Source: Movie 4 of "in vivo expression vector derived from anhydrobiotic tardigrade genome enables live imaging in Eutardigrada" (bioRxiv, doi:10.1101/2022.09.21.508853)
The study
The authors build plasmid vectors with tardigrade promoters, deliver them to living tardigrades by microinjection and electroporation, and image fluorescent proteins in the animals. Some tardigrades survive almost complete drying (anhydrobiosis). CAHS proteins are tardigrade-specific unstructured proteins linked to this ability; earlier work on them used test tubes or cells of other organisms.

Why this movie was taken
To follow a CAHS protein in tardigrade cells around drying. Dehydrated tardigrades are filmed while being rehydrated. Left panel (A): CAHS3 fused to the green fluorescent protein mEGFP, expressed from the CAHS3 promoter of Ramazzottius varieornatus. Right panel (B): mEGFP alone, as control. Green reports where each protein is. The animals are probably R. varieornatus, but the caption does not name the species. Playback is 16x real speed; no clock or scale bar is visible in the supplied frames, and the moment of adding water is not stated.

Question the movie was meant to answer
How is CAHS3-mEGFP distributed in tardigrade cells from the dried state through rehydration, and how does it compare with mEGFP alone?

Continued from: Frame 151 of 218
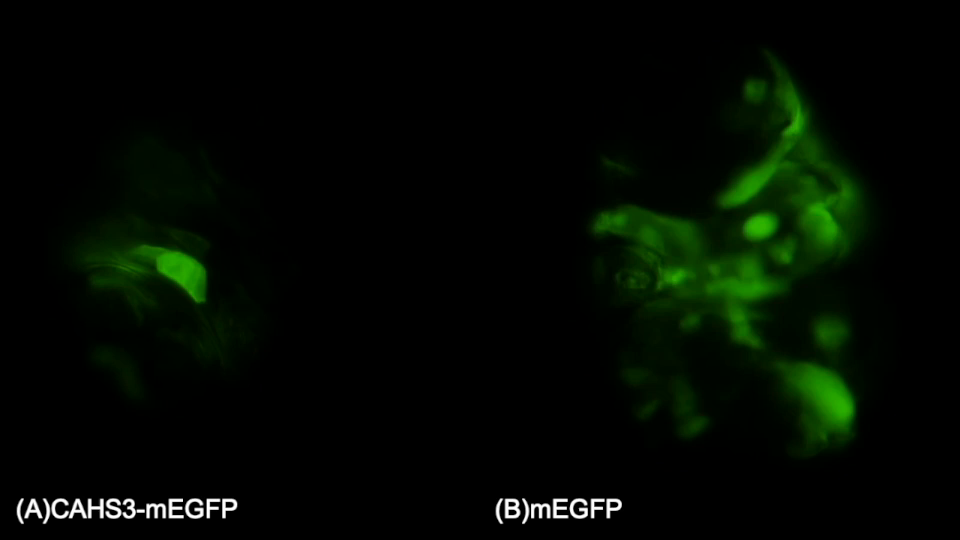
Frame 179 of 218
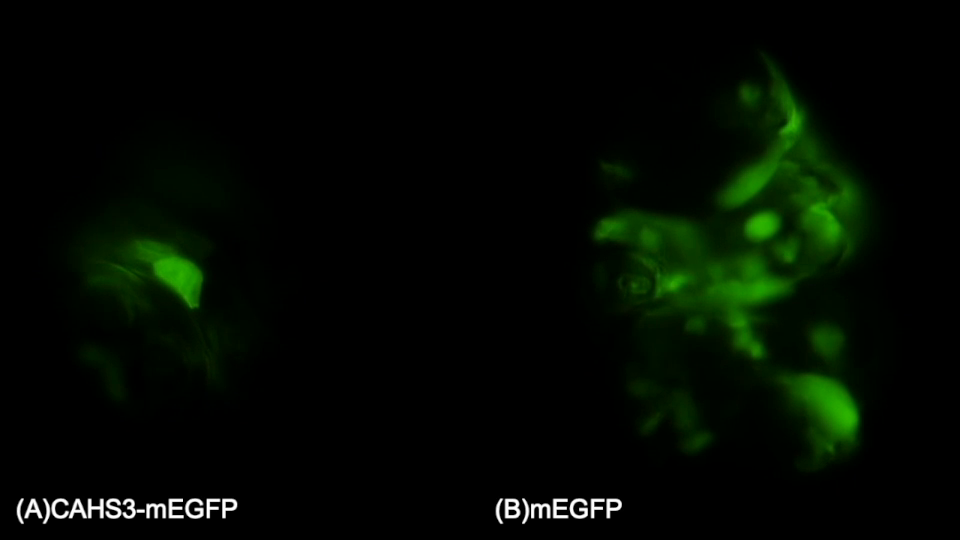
The control animal is still lengthening, but only very slowly. The large tapering mEGFP cell and its nearby rounded body move slightly away from the opposite end, where the pointed tip of the labelled tissue shifts less, so this is slight stretching on top of a drift of the whole animal. Water uptake and cuticle unfolding probably drive it. The elongated cell near the oval body looks fuller and the central band smoother, through swelling or a small focus change. mEGFP still fills its cells broadly.

The compact CAHS3-mEGFP cell has stopped growing: its area holds steady, so its swelling has nearly levelled off. It shifts slightly with its neighbours and narrows toward one end, while a dimmer body beside it becomes broader and more distinct across a dark boundary. The animal is probably turning or unfolding a little, showing these cells from another angle, so some strands may be the edges of adjoining cells. The fine curved strands soften gradually but keep their paths within the diffuse glow. Slow defocus would do this, and slight dispersal of CAHS3 cannot be excluded. Neither animal clearly moves its limbs.

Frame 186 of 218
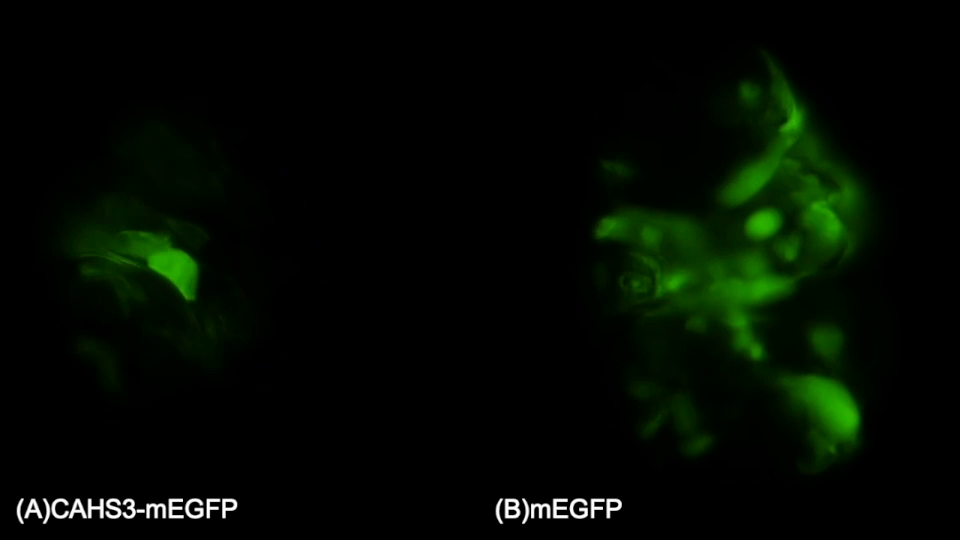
The CAHS3-mEGFP animal shifts or tilts slightly, bringing a different layer of labelled cells into focus. After almost no change, the strands and the compact cell's dimmer neighbour sharpen together in a single frame. The neighbour takes an angular shape with thin bright edges, and a fainter outlined body appears beside it. A thin line past the compact cell's tip brightens at that moment, then fades within two frames as the group moves. Since strands that had softened regain their contrast at once, they had lost focus rather than dissolved.

Closely fitted, angular cells with unequal signal look like epidermis that took up different plasmid doses. In another recording from this study, hydrated CAHS3-mEGFP cells are flat, sharp-cornered and almost evenly filled, much like the compact cell now. The longest strand follows the compact cell's border and continues beyond it, so it may be a cell edge or fold rather than a CAHS3 bundle. The compact cell shows no clear fibres, although blur could hide fine ones.

The control's mEGFP-labelled cells barely change, and no limb movement is clear in either animal.

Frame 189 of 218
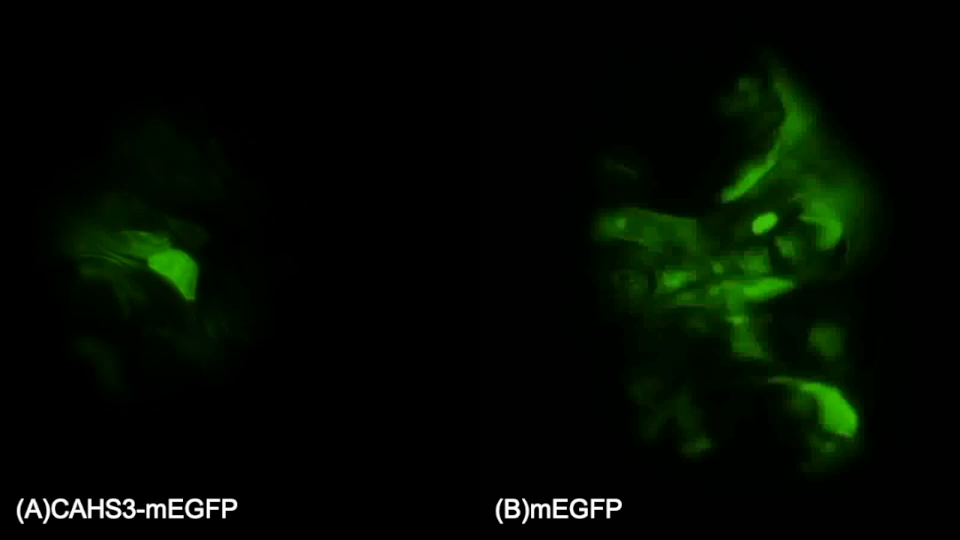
The control animal's cells are being viewed at a different depth rather than shrinking. After blurring slightly, the oval body and the elongated cell beside it narrow sharply, and the large tapering cell becomes a crescent with a thin extension, all while staying in place. Cells losing water would not change this fast in this mixed way. The fuller shapes and smoother central band I earlier attributed partly to swelling were therefore probably mostly defocus. The granular spot and nested arcs fade in the same frames, but the image also turns blocky there, so their fading may be compression rather than a different depth.

In this plane, the central band resolves into several small, separate bodies, and mEGFP fills most cells fairly evenly up to crisp edges, as expected for soluble protein. Small brighter spots may be nuclei, which free mEGFP can enter, or overlapping cells.

The CAHS3-mEGFP cells and strands keep their arrangement and only soften slightly with focus, so nothing indicates assembly or dissolution.

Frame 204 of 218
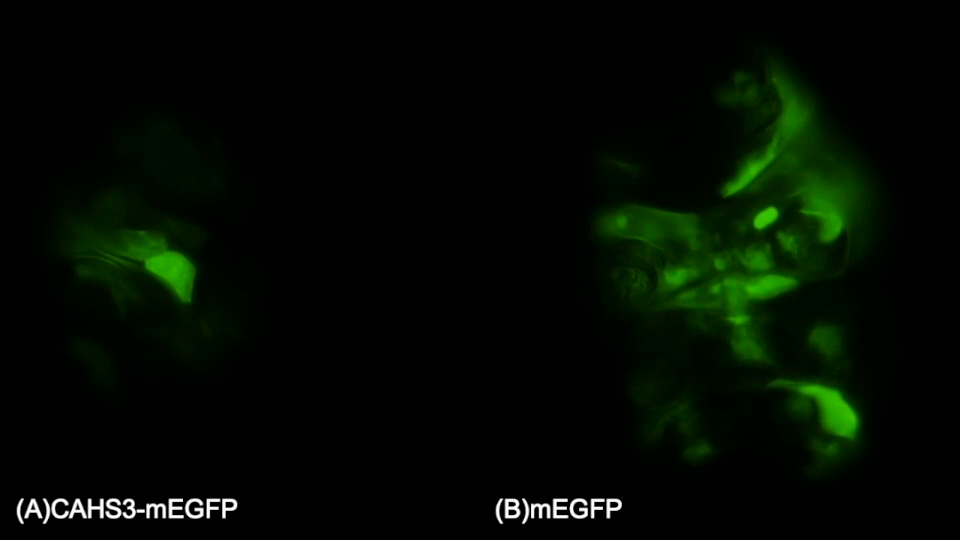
The control's cells show almost no further swelling: the tapering cell, oval body and creased sheet keep their sizes and places, so water uptake has nearly levelled off or is too slow to detect here. Finer detail emerges mainly as compression clears, and the granular spot and nested arcs return while the neighbouring cells stay sharp. mEGFP fills the elongated and oval cells fairly evenly, as expected for soluble protein, and a round, brighter spot within one sheet may be a nucleus.

The compact CAHS3-mEGFP cell shifts slightly toward its labelled neighbours late in the interval and covers slightly less area, as expected if it is tilting. The streaks on its far side fade, while the nested strands on the other side hold their contrast and the main strand keeps its course. Tilting or a focus change explains this mixed result better than disassembly, although the diffuse glow beside the strands is still present and hides finer structure. Neither animal clearly moves its limbs, so strand behaviour after active recovery remains untested.

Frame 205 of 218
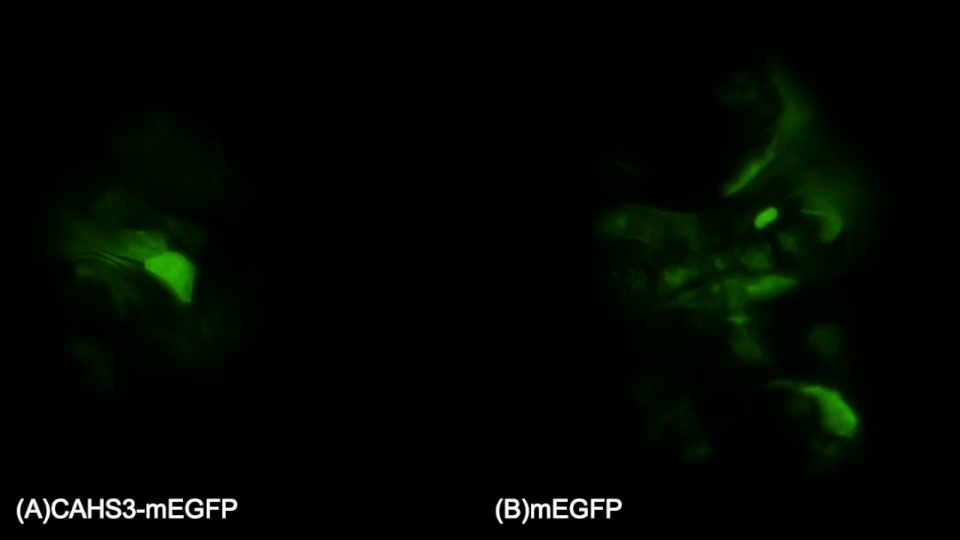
The control's cells have probably not lost mEGFP. Every labelled structure dims together within a single frame, while the tapering cell, oval body, elongated cell and creased sheet keep their outlines and places. Leakage from damaged cells or a fall in cytoplasmic pH, which can dim mEGFP, would be expected to differ from cell to cell, and no haze of escaped protein appears. Bleaching should be more gradual, so lower illumination or exposure is the likeliest cause. This also supports the same explanation for the abrupt early drop in CAHS3-mEGFP.

The oval body dims least, perhaps because its signal was near saturation. The tapering and elongated cells now show gentle gradients, so the even filling I described earlier may have been partly saturation. The compact CAHS3-mEGFP cell could hide fibres in the same way.

The CAHS3-mEGFP cell and strands do not change, and neither animal visibly swells or moves its limbs.

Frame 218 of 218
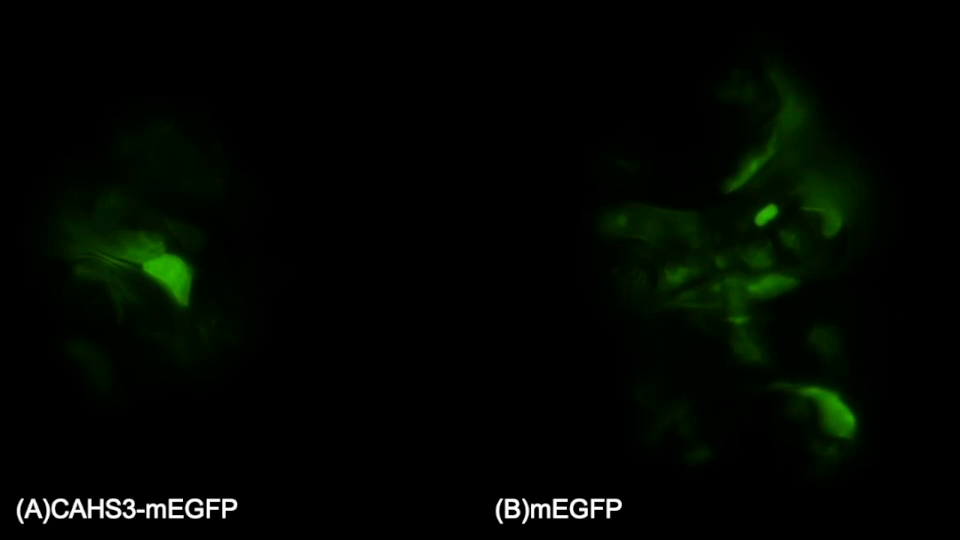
The CAHS3-mEGFP animal is still unfolding or tilting very slowly, without visible redistribution of the protein. The compact cell gradually shifts with its dimmer neighbour, its tip tapers slightly more, and the nested strands alongside it change spacing a little but stay continuous. Sliding or unfolding tissue explains this better than CAHS3 assembly or dissolution, since neither the strands' contrast nor the glow around them changes.

The control's mEGFP-labelled cells keep their shapes and places, so swelling has nearly stopped or is too slow to detect. Their signal stays at its lowered level without fading further, which again favours an illumination or exposure change over leakage or bleaching.

Overall, both animals expand during rehydration: the control's body lengthens and widens, and the compact CAHS3-mEGFP cell grows markedly before levelling off. A few CAHS3-mEGFP strands last to the end, in a diffuse glow that built up around them. The movie does not establish that the strands are filaments, since they could be cell edges or folds, nor that the glow is dispersing CAHS3, since it could be labelled tissue out of focus. Neither animal clearly resumes limb movement, so any CAHS3 change during fuller recovery would fall outside this recording.

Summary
A drying tardigrade contracts, folding its cuticle and compressing its cells. Rehydration lets water cross the cuticle, swell the cells and unfold the body. Times are frame numbers, because the frames show no clock.

Both animals start contracted (frame 1). The CAHS3-mEGFP animal is probably wetted around frames 11-15: its signal blurs, doubles and keeps rising to frame 44, revealing a compact cell, a ring and fans of curved strands. The control is probably wetted around frames 24-28. Its mEGFP brightens by roughly 40% in frames 28-33. Its body then lengthens by about 16% and widens by about a fifth from the dry state to frame 84, most clearly in frames 40-68, while its mEGFP-filled sheets separate. Its swelling then slows and is barely detectable after about frame 189.

CAHS3-mEGFP halves in one frame at frame 45, and mEGFP does the same at frame 205. Both drops are almost certainly exposure or illumination changes. After frame 45 the compact CAHS3-mEGFP cell grows to nearly twice its projected area by frame 151, then levels off. A diffuse glow builds beside the strands, and the ring evens out. A few nested strands remain at frame 218. Neither animal clearly moves its limbs.

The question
The movie answers it partly. Early in rehydration, CAHS3-mEGFP appears as fine strands and fans around a compact cell (frames 23-44), whereas mEGFP alone mostly fills broad sheets and rounded bodies (frames 28, 40). Later, CAHS3-mEGFP fills the enlarged cell almost evenly, with fewer, lower-contrast strands in a diffuse glow (frames 123-218). This would fit CAHS3 assemblies that partly disperse with water, as CAHS3 filaments did in about 6 minutes in human cells returned to normal medium (PMC9592077). It would also fit folded epidermis opening and leaving focus: strand contrast falls within two frames at frames 110-111 and returns in one at frame 184, and the control too shows streaks, creases and thin edges.

Filaments and their dissolution are therefore not established. Cells, wetting times and exposures are not matched, and no hydrated "before" state is shown. Other work is divided. Antibody staining of sectioned dry tardigrades showed CAHS3 filaments (PMC10691217), but the makers of this vector saw a mesh with mEGFP alone in a drying epidermal cell and attributed it to vesicles and compaction (PMC10691207).

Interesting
1. Free mEGFP stays inside the control's labelled cells as they swell, with no lasting haze spreading from them. Their membranes probably remain sealed through rehydration. I am moderately confident, since small leaks would be missed. A membrane-impermeant dye added with the water, followed by survival scoring, would test this.

2. Both proteins brighten soon after wetting (CAHS3-mEGFP from frames 11-15 to 44, mEGFP in frames 28-33), too fast for new synthesis. Because mEGFP alone does it too, the cause is probably the fluorophore or the tissue optics, not CAHS3: drying may quench mEGFP reversibly, or dry tissue may scatter its light. Confidence is moderate that it is shared and low on the cause, because both animals also go through a focus change. Fluorescence lifetime imaging at fixed focus and exposure, with a second fluorescent protein as reference, would separate these explanations.

3. Closely fitted, angular cells carry unequal CAHS3-mEGFP (frames 186, 218). They are probably epidermis, where this promoter is mainly active (PMC11609603), with different plasmid doses or different promoter activity. Confidence is moderate for the cell type and low for the cause. A second promoter driving another fluorescent protein from the same plasmid, plus membrane and nuclear stains, would test both.

